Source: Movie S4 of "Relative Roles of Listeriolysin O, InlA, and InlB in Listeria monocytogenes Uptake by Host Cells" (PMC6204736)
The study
The authors compare how three Listeria proteins, the toxin LLO and the surface proteins InlA and InlB, contribute to bacterial attachment to and entry into human cells, including four hepatocyte cell lines.

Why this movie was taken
To check whether the hepatocyte lines can respond to InlB, whose receptor is c-Met. Live Huh7 cells (if this is Movie S4; Movie S3 shows PLC5 cells) were filmed at 37°C with a 63× objective. No bacteria are mentioned. Purified recombinant InlB (1 nM) was added 5 min after imaging began; the "+InlB" label is present in the last frame. It is a single panel in transmitted light with no fluorescent marker; the methods say DIC, the caption says phase contrast. One frame every 20 s for 15 min (46 frames). Black arrows mark places chosen by the authors. Scale bar 10 µm.

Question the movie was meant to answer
Does the cell surface or cell edge behave differently after InlB is added than before, and if so, where and how soon?

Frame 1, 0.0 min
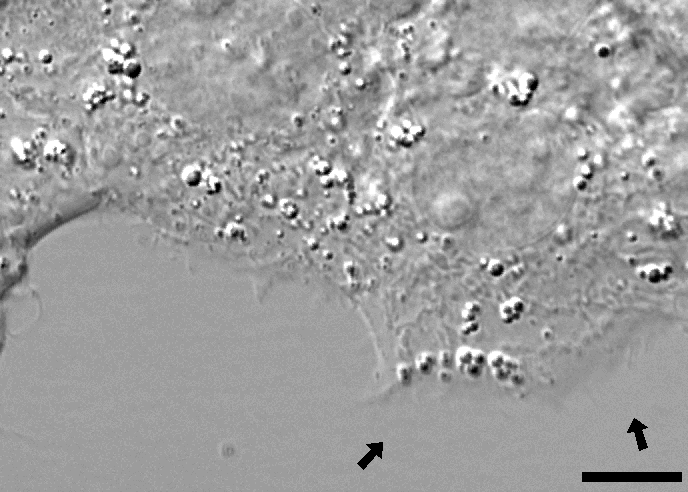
These are probably Huh7 human hepatoma cells, joined in a sheet with a free margin facing bare substrate. The close-up shows one cell's large, smooth nucleus with a round body that is probably its nucleolus. Around it, the cytoplasm holds clusters of highly refractile spheres, most likely lipid droplets, which hepatocyte lines commonly store. The thin margin is where actin polymerisation against the membrane could push the cell outward, while adhesions and contractile actin hold its shape.

The experiment will probe c-Met, the receptor tyrosine kinase for hepatocyte growth factor. From other work, InlB binds and activates c-Met, and signalling through PI3K and Rac to Arp2/3-driven actin assembly can produce ruffles and lamellipodia, the same machinery *Listeria* exploits for entry. Soluble InlB isolates this response from bacterial contact and the toxin LLO.

Now, before InlB, the margin looks largely quiet. It curves inward toward a pointed corner near one arrow, as expected if contractile tension is borne between anchored points, and carries a few fine spikes that could be filopodia or retraction fibres. Droplets lie almost at the edge there, so little broad, organelle-free lamellipodium extends beyond them; near the other arrow the margin is thin and flat. One frame cannot show whether the edge is still, so the next five minutes provide the baseline.

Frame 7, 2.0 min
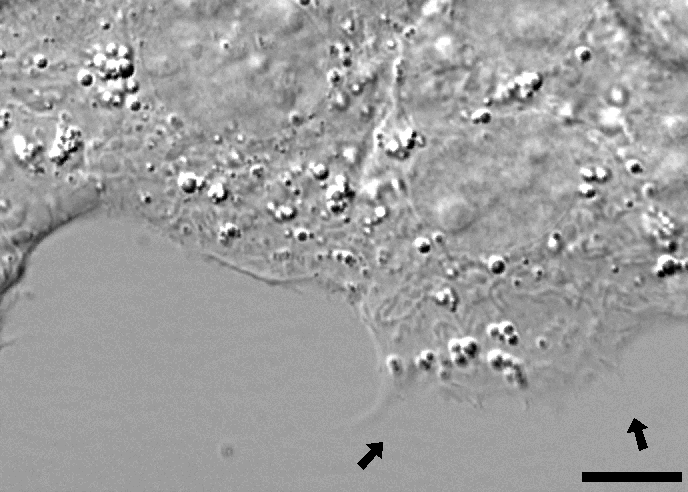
Before InlB, the cells already remodel their free margin, so the baseline is not still. The largest event is on the concave edge: at 2.0 min the cell raises a continuous thin ridge about 12 µm long, absent 20 s earlier, most likely a ruffle folding up from the margin. Elsewhere along that edge fine projections come and go.

At the pointed corner near one arrow, the cell extends a thin, organelle-free veil that is faint at about 1 min and reaches a few micrometres farther out by 2.0 min. Local actin polymerisation probably drives this small lamellipodium. Near the other arrow, the margin shows fine spikes but no comparable broad advance. The cell across the gap also puts out small looped veils in the first 40 s.

Inside, the probable lipid droplets shift and regroup while the nucleus stays in place, as expected from motor-driven transport and cytoplasmic stirring. A second nucleus lies beyond a bright seam, probably the border with a neighbouring cell.

Because spontaneous protrusion occurs, an InlB response must exceed it in extent, rate or persistence.

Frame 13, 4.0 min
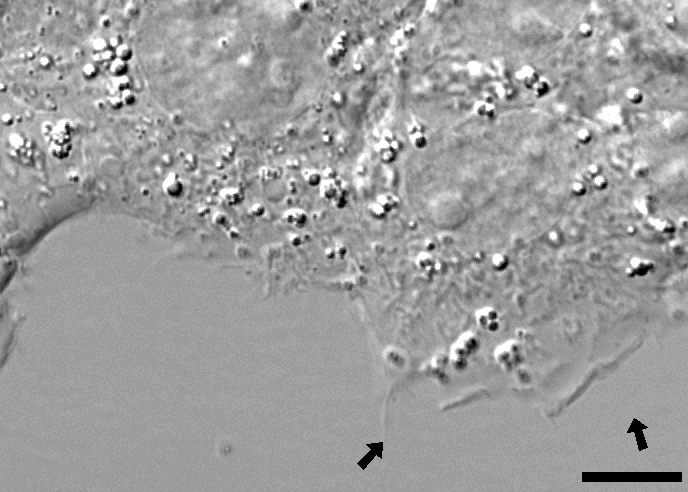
The cell has begun ruffling along its free margin between the two arrows, apparently before InlB: the stated addition is at 5 min, and no "+InlB" label is present yet. Between about 2 and 3 min this edge carries mainly short spikes. Small ridges appear at 3.3 min, and by 4.0 min a crisp ridge roughly 10 µm long borders a thin, organelle-free veil reaching toward the second arrow, where broad advance was previously lacking. Arp2/3-driven actin assembly probably pushes the membrane out faster than new adhesions hold it down, so the edge lifts and folds.

The corner veil, by contrast, does not last. It fades by about 3 min, and the cell then forms spikes there, leaving one long, thin process at 4.0 min, either a filopodium or a retraction fibre. The concave edge has lost its ridge and bears small veils and spikes.

Residual growth factor or intrinsic Rac activity could drive this. Ruffles alone therefore cannot be credited to InlB.

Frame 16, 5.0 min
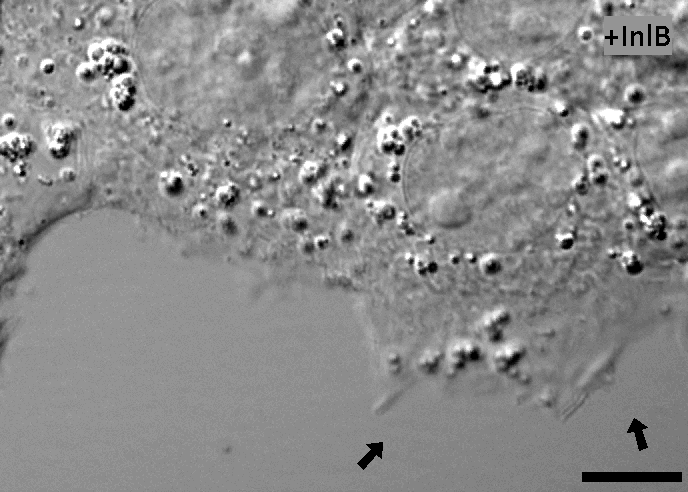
The cell takes down its spontaneous ruffles just before InlB arrives, then shows new ridges too early to credit to the ligand with confidence. The label first appears at 4.7 min, but the field dims abruptly and the focus jumps only between 4.7 and 5.0 min, so the protein was probably added in that gap and the 4.0 min ruffle preceded it. By 4.3 min the cell has shortened that ridge and lost the long process at the corner; by 4.7 min only faint folds remain. At 5.0 min a straight ridge about 4 µm long stands at the corner, and closely spaced folds about 9 µm long run toward the second arrow.

Focus has probably moved upward by 5.0 min: nuclear envelopes sharpen while droplets near the margin blur. Ridges that stay fairly crisp are therefore probably membrane sheets lifted off the substrate, and the refocusing may itself reveal them.

InlB could already be engaging c-Met, but at most 20 s have passed. These ridges do not exceed the baseline, and the margin has not clearly advanced, so persistence and spread are the tests ahead.

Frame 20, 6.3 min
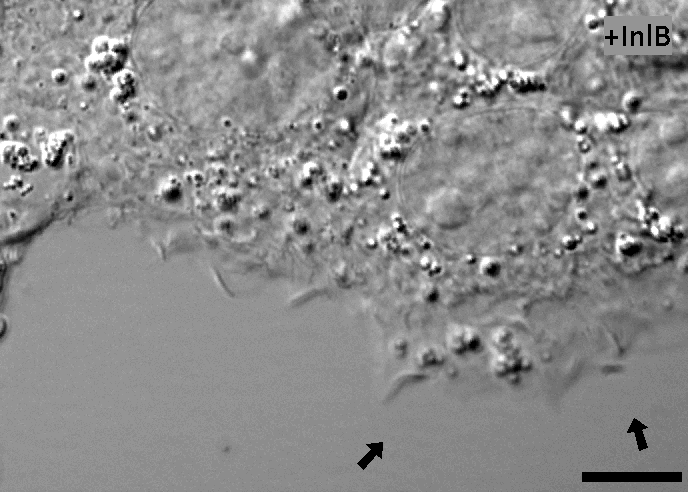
The cells now ruffle over more of their surface than at any sampled moment before InlB, the first change here that fits a c-Met response. The concave margin raises a fold about 8 µm long by 5.7 min. That fold alone is no larger than the ridge of about 12 µm seen there at 2.0 min; what is new is that activity continues, and by 6.3 min several separate curved ridges stand along the margin, each roughly 3–4 µm long. Fine folds also appear on the thin cytoplasm between nucleus and margin at 5.7–6.0 min. They were sparse at 5.0 min, when focus was already raised, so refocusing alone is an unlikely explanation.

Individual ridges change or vanish within 20–40 s, including a crisp one between the arrows at 5.3 min. Probably Rac and Arp2/3 repeatedly push up weakly anchored sheets that then collapse. The corner has not clearly advanced, so the cell is folding membrane more than spreading.

Onset about 1 min after addition is plausible for receptor signalling; in HeLa cells, HGF acting on the same receptor gives ruffles that peak at 5 min among the times sampled (PMC5960701). Fluid disturbance during addition or a spontaneous burst remains possible.

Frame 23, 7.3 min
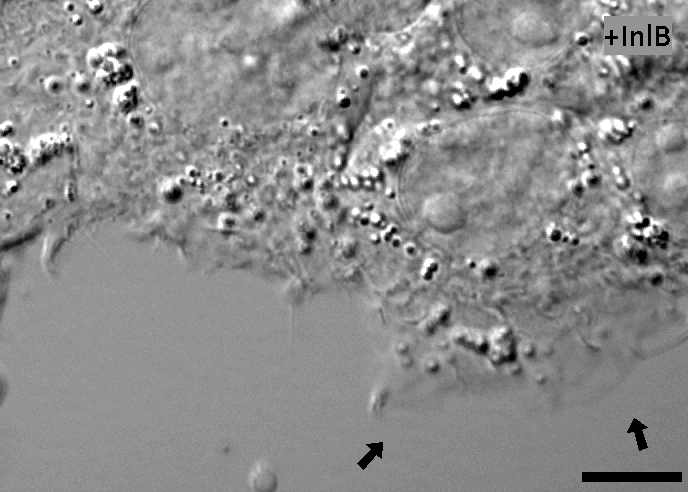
The cells keep ruffling and spread it to new margin, so the response now passes the persistence test as well as the spread test. Along the concave edge, curved ridges at 6.3–6.7 min give way by 7.0 min to folded loops about 3–5 µm across, one at the inner corner beside the neighbouring cell. By 7.3 min most loops have subsided, leaving small veils and a fine process that could be a retraction fibre. Actin probably pushes up poorly anchored membrane repeatedly, then the sheets fold back.

At the corner, the cell raises a straight ridge about 9 µm long at 6.7 min, set back across the line of droplets, and replaces it by 7.0 min with a small upturned veil. Between the arrows, it raises a crisp oblique ridge about 8 µm long at 7.0 min, then shows a smoother, flatter veil with a rounded edge at 7.3 min. Perhaps some membrane is settling into a lamellipodium, but the corner tip has moved outward only about 1–2 µm, within the range of earlier fluctuation.

Two minutes or more of activity favours c-Met signalling over a brief disturbance from the addition, though without a mock addition a spontaneous burst remains possible.

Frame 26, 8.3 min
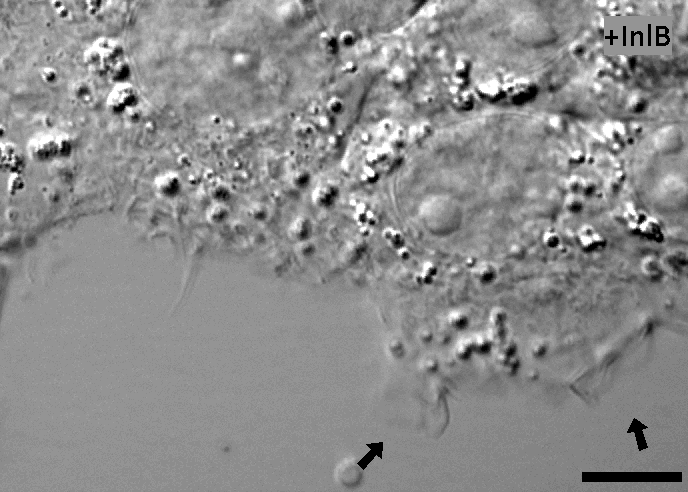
The cells now concentrate ruffling at the margin near the two arrows, but do not hold the ground they gain. The veil I suggested might be settling into a lamellipodium has not settled. Near the second arrow its edge pushes out about 2 µm by 7.7 min, then rolls back into a wavy ridge at 8.0 min and a straighter one about 10 µm long at 8.3 min, a few micrometres behind its furthest reach. Actin assembly probably outpaced adhesion, so retrograde flow and contraction could fold the loose sheet back.

At the corner, the cell raises faint, nested arcs at 7.7 min and curled loops at 8.0 min. By 8.3 min one hooked fold about 5 µm long reaches slightly beyond the earlier tip. Meanwhile the concave margin loses most folds and bears long, thin processes, possibly retraction fibres.

Sustained, large ruffles more than three minutes after InlB support c-Met signalling, though the longest ridge roughly matches the 4.0 min one; persistence, not ridge size, distinguishes the response.

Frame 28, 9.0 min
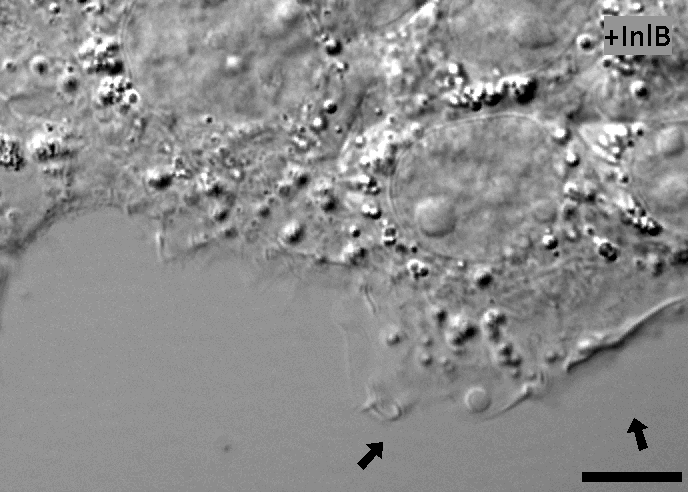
The cell now spreads and folds at once, spreading at the corner while drawing membrane up into a ridge beside the second arrow. At the corner, it extends a flat, organelle-free veil about 3–4 µm sideways, with a thin edge clear by 8.7 min. By 9.0 min, a broad lobe also bulges about 3 µm toward the second arrow, and a small curled loop marks the tip, which is no farther out than before. Actin assembly is probably pushing this sheet while new adhesions begin to hold it. The sphere over the lobe lay outside the cell at 8.3 min, so it is probably a drifting particle, not a macropinosome.

Near the second arrow, the ridge thickens, then forms a continuous fold at least 14 µm long, running out of the field, along a margin pulled slightly inward. It is thicker than the ridges of about 12 µm seen before InlB but only modestly longer, so persistence and spread still distinguish the response better than ridge length. The concave margin swaps its long process for a short spike and small veils.

Four minutes after addition, this further supports c-Met signalling, though the new lobe has yet to prove durable.

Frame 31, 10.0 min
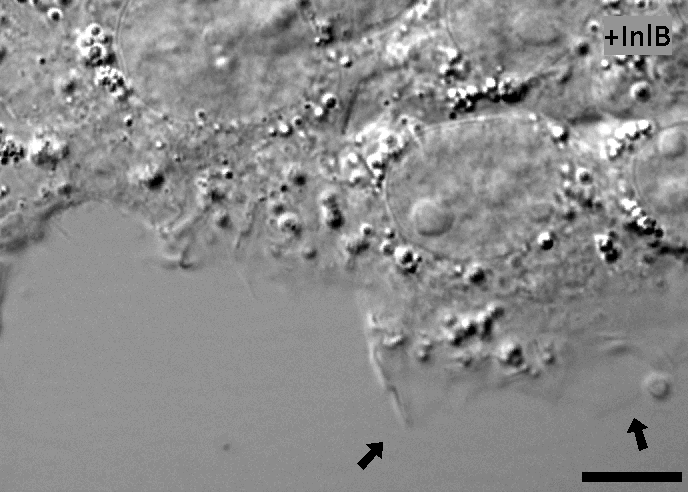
The cell reverses which stretches of margin it extends: beside the second arrow it spreads, while at the corner it folds back. Near the second arrow, the long fold disappears by 9.3 min and a thin, organelle-free veil reaches roughly 5 µm beyond its former line. By 10.0 min the veil is still spread, with only faint ridges over it. The cell may have unrolled stored membrane into a lamellipodium, though new actin assembly could give the same result.

At the corner, the sideways veil widens slightly until 9.7 min. The cell then withdraws it within 20 s, leaving a straight ridge about 11 µm long, so adhesions probably never held it firmly. The neighbouring lobe keeps a thin, flat edge after its ridges subside. The concave margin resumes folding by 9.7 min.

Five minutes after the label, this continued turnover still fits c-Met signalling, with the second-arrow sheet now the best candidate for lasting advance. The sphere's rapid shift toward that sheet supports its being a drifting particle.

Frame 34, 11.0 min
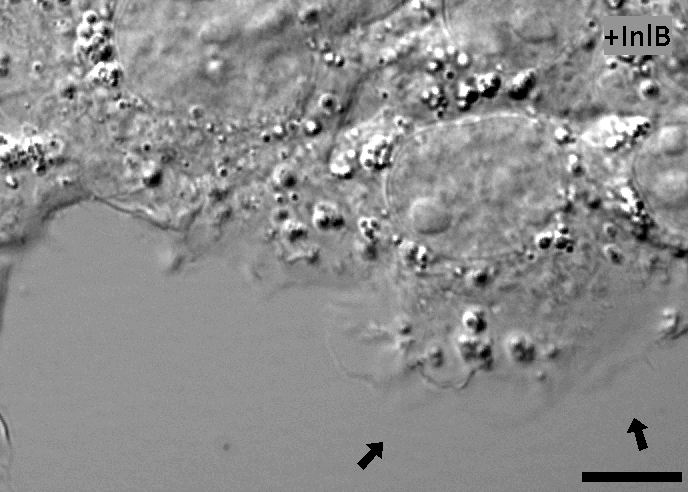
The cell now folds its margin and flings out fresh sheet within a minute, so membrane cycles between ridge and veil faster than adhesions consolidate it. By 10.3 min it breaks up the straight corner ridge and raises a new one beside the droplets; by 10.7 min this is a wavy fold about 15 µm long, while the corner tip pulls back roughly 3 µm.

By 11.0 min much of the fold has gone. A thin, organelle-free veil spreads about 4 µm sideways from the corner, and another faint lobe reaches some 4 µm beyond the remaining ridge. Because most of this spread appears within 20 s, unrolling of folded membrane probably adds to new actin assembly.

The second-arrow sheet, my candidate for lasting advance, seems to lose ground and folds at its far side. Along the concave margin, the cell builds a continuous thin ridge over 10 µm long.

Six minutes after the label, widespread cycling remains consistent with c-Met signalling, without secure net advance.

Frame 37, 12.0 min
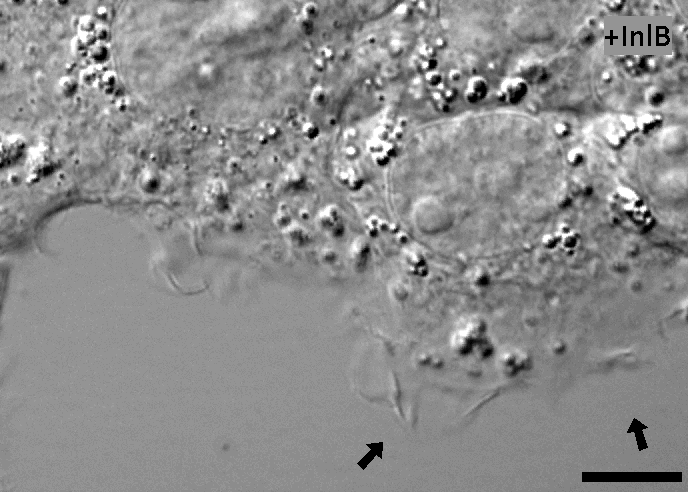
The cell turns the sheets it had just spread back into upright folds, then begins spreading again. At the corner, it replaces the sideways veil with spikes and folds by 11.3 min, while a crisp ridge rises on the neighbouring lobe. By 11.7 min two ridges, each about 10 µm long, frame a thin sheet coming to a point toward the first arrow. By 12.0 min the sheet between them has drawn in, the ridges have broken up, and a small veil bulges about 4 µm sideways again. Contractile actin flow probably pulls in loosely anchored edges faster than adhesions mature, while polymerisation restarts nearby.

Along the concave margin, the cell swaps its continuous ridge for loops and spikes, then a curved fold reaching roughly 6 µm outward. Beside the second arrow it makes only short folds, so that sheet no longer looks like a lasting advance.

Seven minutes after the label, ruffling has not visibly waned, consistent with sustained c-Met signalling.

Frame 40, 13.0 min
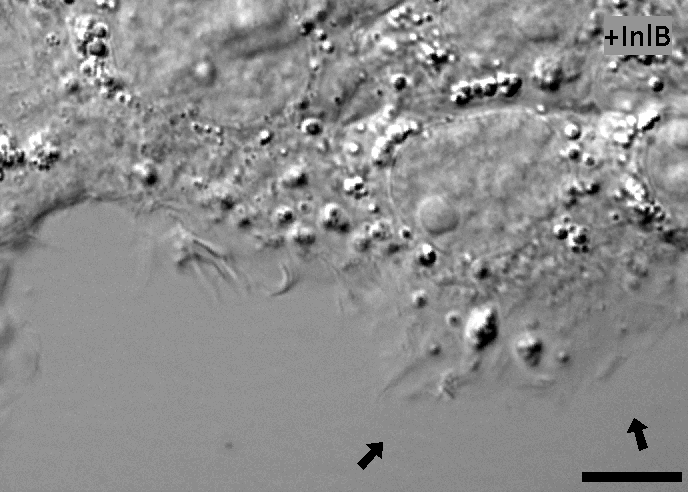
The cells keep cycling membrane, but the strongest folding shifts from the corner to the concave margin, which probably belongs to the neighbouring cell. At the corner, the cell gathers its sideways veil and spikes into a continuous fold about 11 µm long by 12.3 min, with the tip drawn back 2–3 µm. It breaks that fold into short ridges by 12.7 min, and by 13.0 min only faint ridges and a small tuft remain, with no recovery of the tip. Contraction and retrograde actin flow probably outpace adhesion here.

Along the concave margin, the reaching fold collapses by 12.3 min into a compact knot and low ridge. The cell then raises parallel folds, up to about 7 µm long at 13.0 min, beside a new hooked one. The edge nearest the gap now lies 2–3 µm beyond its line before InlB, so this stretch may be keeping some ground. Across the gap, another cell seems to ruffle, then spread a faint veil; it made small veils before InlB too, so its activity is weak evidence.

Eight minutes after addition, this still fits c-Met signalling, expressed mainly as turnover.

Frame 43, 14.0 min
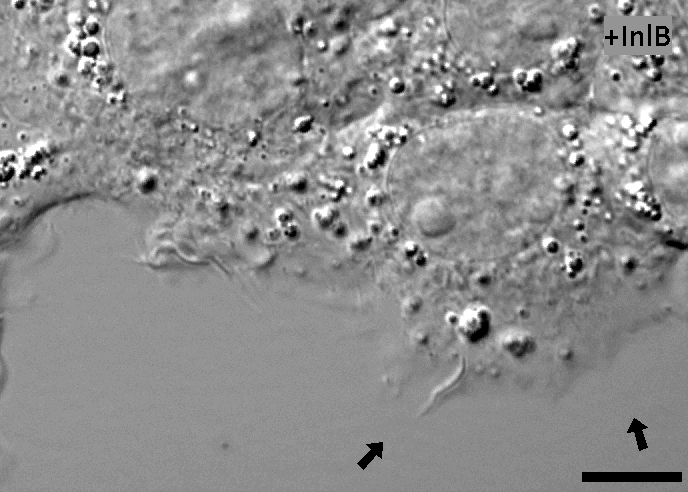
The cells are still turning membrane over rapidly nine minutes after addition, and the corner revives briefly after its lull. It carries only short ridges and faint, spiked sheet through 13.7 min. Then, within 20 s, the cell raises a crisp, wavy ridge about 7 µm long, whose outer end reaches 1–2 µm beyond the local edge at 13.0 min. Such speed suggests that existing thin sheet buckled upright, probably with fresh actin assembly. Beside the second arrow, the margin loses its short ridge, looks smoother and draws back to its line before InlB.

Along the concave margin, the cell gathers its parallel folds into a peaked, fanned fold by 13.3 min, curls them into loops about 4–5 µm across by 13.7 min, then collapses these into a wavy ridge with fine spikes. The loops could be macropinocytic cups, but no vesicle is seen leaving them. This stretch of edge stays about 3 µm beyond its earlier line. The cell across the gap folds its veil by 13.3 min and withdraws most of it by 13.7 min.

This still fits sustained c-Met signalling, with ground held only along the concave margin.

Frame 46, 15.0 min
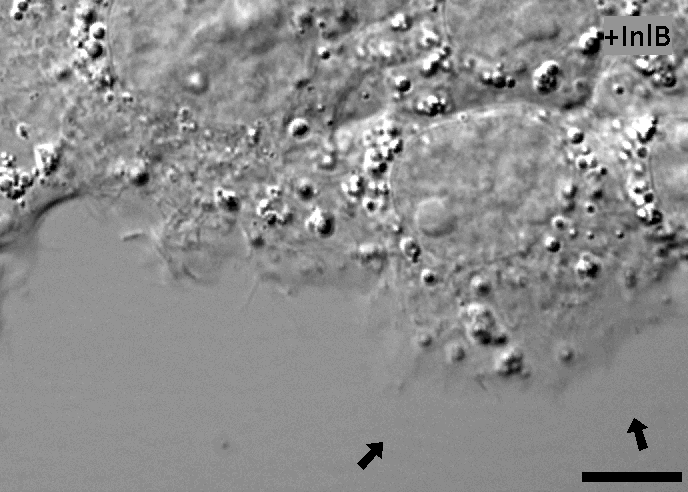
The cells finish the recording still folding membrane, but the corner changes from a tall ruffle to thin, spiked sheet. By 14.3 min the cell has collapsed its crisp corner ridge into small curls. By 14.7 min a faint veil with radiating spikes fans outward and sideways, and by 15.0 min only short spikes and faint sheet remain. The spikes could be filopodia or retraction fibres exposed as loosely held membrane withdraws. The corner and the smooth margin beside the second arrow end at about their lines before InlB.

Along the concave margin, the cell gathers its wavy ridge into a fanned knot at 14.3 min, then spreads it into loops and a mesh of fine folds. Near the gap this sheet ends about 3 µm beyond the earlier edge, partly because the cell itself has shifted: its nucleus lies 2–3 µm closer to the far side of the gap than at 5.0 min.

Overall, addition is followed within about a minute by wider ruffling, which lasts to the end on the concave margin but fades at the corner, consistent with c-Met signalling in this line. Spontaneous ruffling before addition and the lack of a mock addition or c-Met block keep that link inferential.

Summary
These hepatoma cells, probably Huh7, push thin actin-rich sheets from a free margin. From other work, InlB activates c-Met, which can drive Rac- and Arp2/3-dependent ruffling.

The margin was already active before InlB. At 2.0 min a ridge about 12 µm long rose on the concave margin while the corner cell extended a small veil, and at 4.0 min another of 11–12 µm rose near the second arrow, then subsided. The label appears at 4.7 min, and an abrupt dimming and refocus by 5.0 min probably mark the addition itself. From 5.7 to 6.3 min, ruffling spread along the concave margin and over thin cytoplasm behind the corner. At 9.0 min the cell raised a fold at least 14 µm long beside the second arrow while spreading a veil at the corner. From 10 min veils repeatedly became folds and back, often within 20–40 s. The corner quietened after about 12.3 min apart from one brief ridge at 14.0 min, and both it and the second-arrow margin ended near their starting lines. The concave margin kept folding, and near the gap ended about 3 µm farther out, partly through a sideways shift of the cell. Actin assembly probably outpaces adhesion, letting contraction and retrograde flow pull sheets back.

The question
Partly answered. After InlB, the edge ruffles more widely and persistently, starting about one minute after addition (5.7–6.3 min) along the concave margin, then strongly at the corner and near the second arrow (about 8.3–12.3 min). Activity continues to 15.0 min on the concave margin, which fits a c-Met response. However, the ridges at 2.0 and 4.0 min show that ruffling itself is not specific to InlB and that single ridge length barely separates before from after; the focal shift also makes folds easier to see afterwards. The paper's companion movies of HepG2, Hep3B and PLC5 cells show larger ruffles rising about one to three minutes after the same addition step, which makes a chance burst less likely. None has a mock addition or c-Met inhibitor, so the movies show a change after InlB but cannot prove InlB caused it.

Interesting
1. The cells cycle membrane between veil and fold, and only the concave margin keeps ground (about 3 µm by 15.0 min). Adhesion may limit spreading. I am confident of the cycling, less so of the cause. Imaging actin and paxillin by TIRF, on different matrix densities, would test it.

2. Activity shifts from the corner and second-arrow margin (9.0–12.0 min) to the concave margin (13.0 min onward). A seam between two nuclei suggests these stretches belong to two neighbouring cells responding on different schedules, rather than sectors of one cell competing for Rac or actin. My confidence is low. Kymographs of many cells with a membrane marker and a Rac biosensor would separate these.

3. The neighbouring cell's nucleus moves 2–3 µm sideways between about 7.7 and 13 min, and a body inside it moves about 5 µm, so it may also turn. This could reflect early motility downstream of c-Met or ordinary drift in the sheet. My confidence in the movement is fair, in the cause low. Tracking nuclei before and after InlB or mock addition would test it.

4. Ruffles curl into loops 3–5 µm across (7.0 and 13.7 min), possibly macropinocytic cups. My confidence is low because no vesicle was seen leaving them. Fluorescent dextran uptake with and without InlB and a c-Met inhibitor would test this.

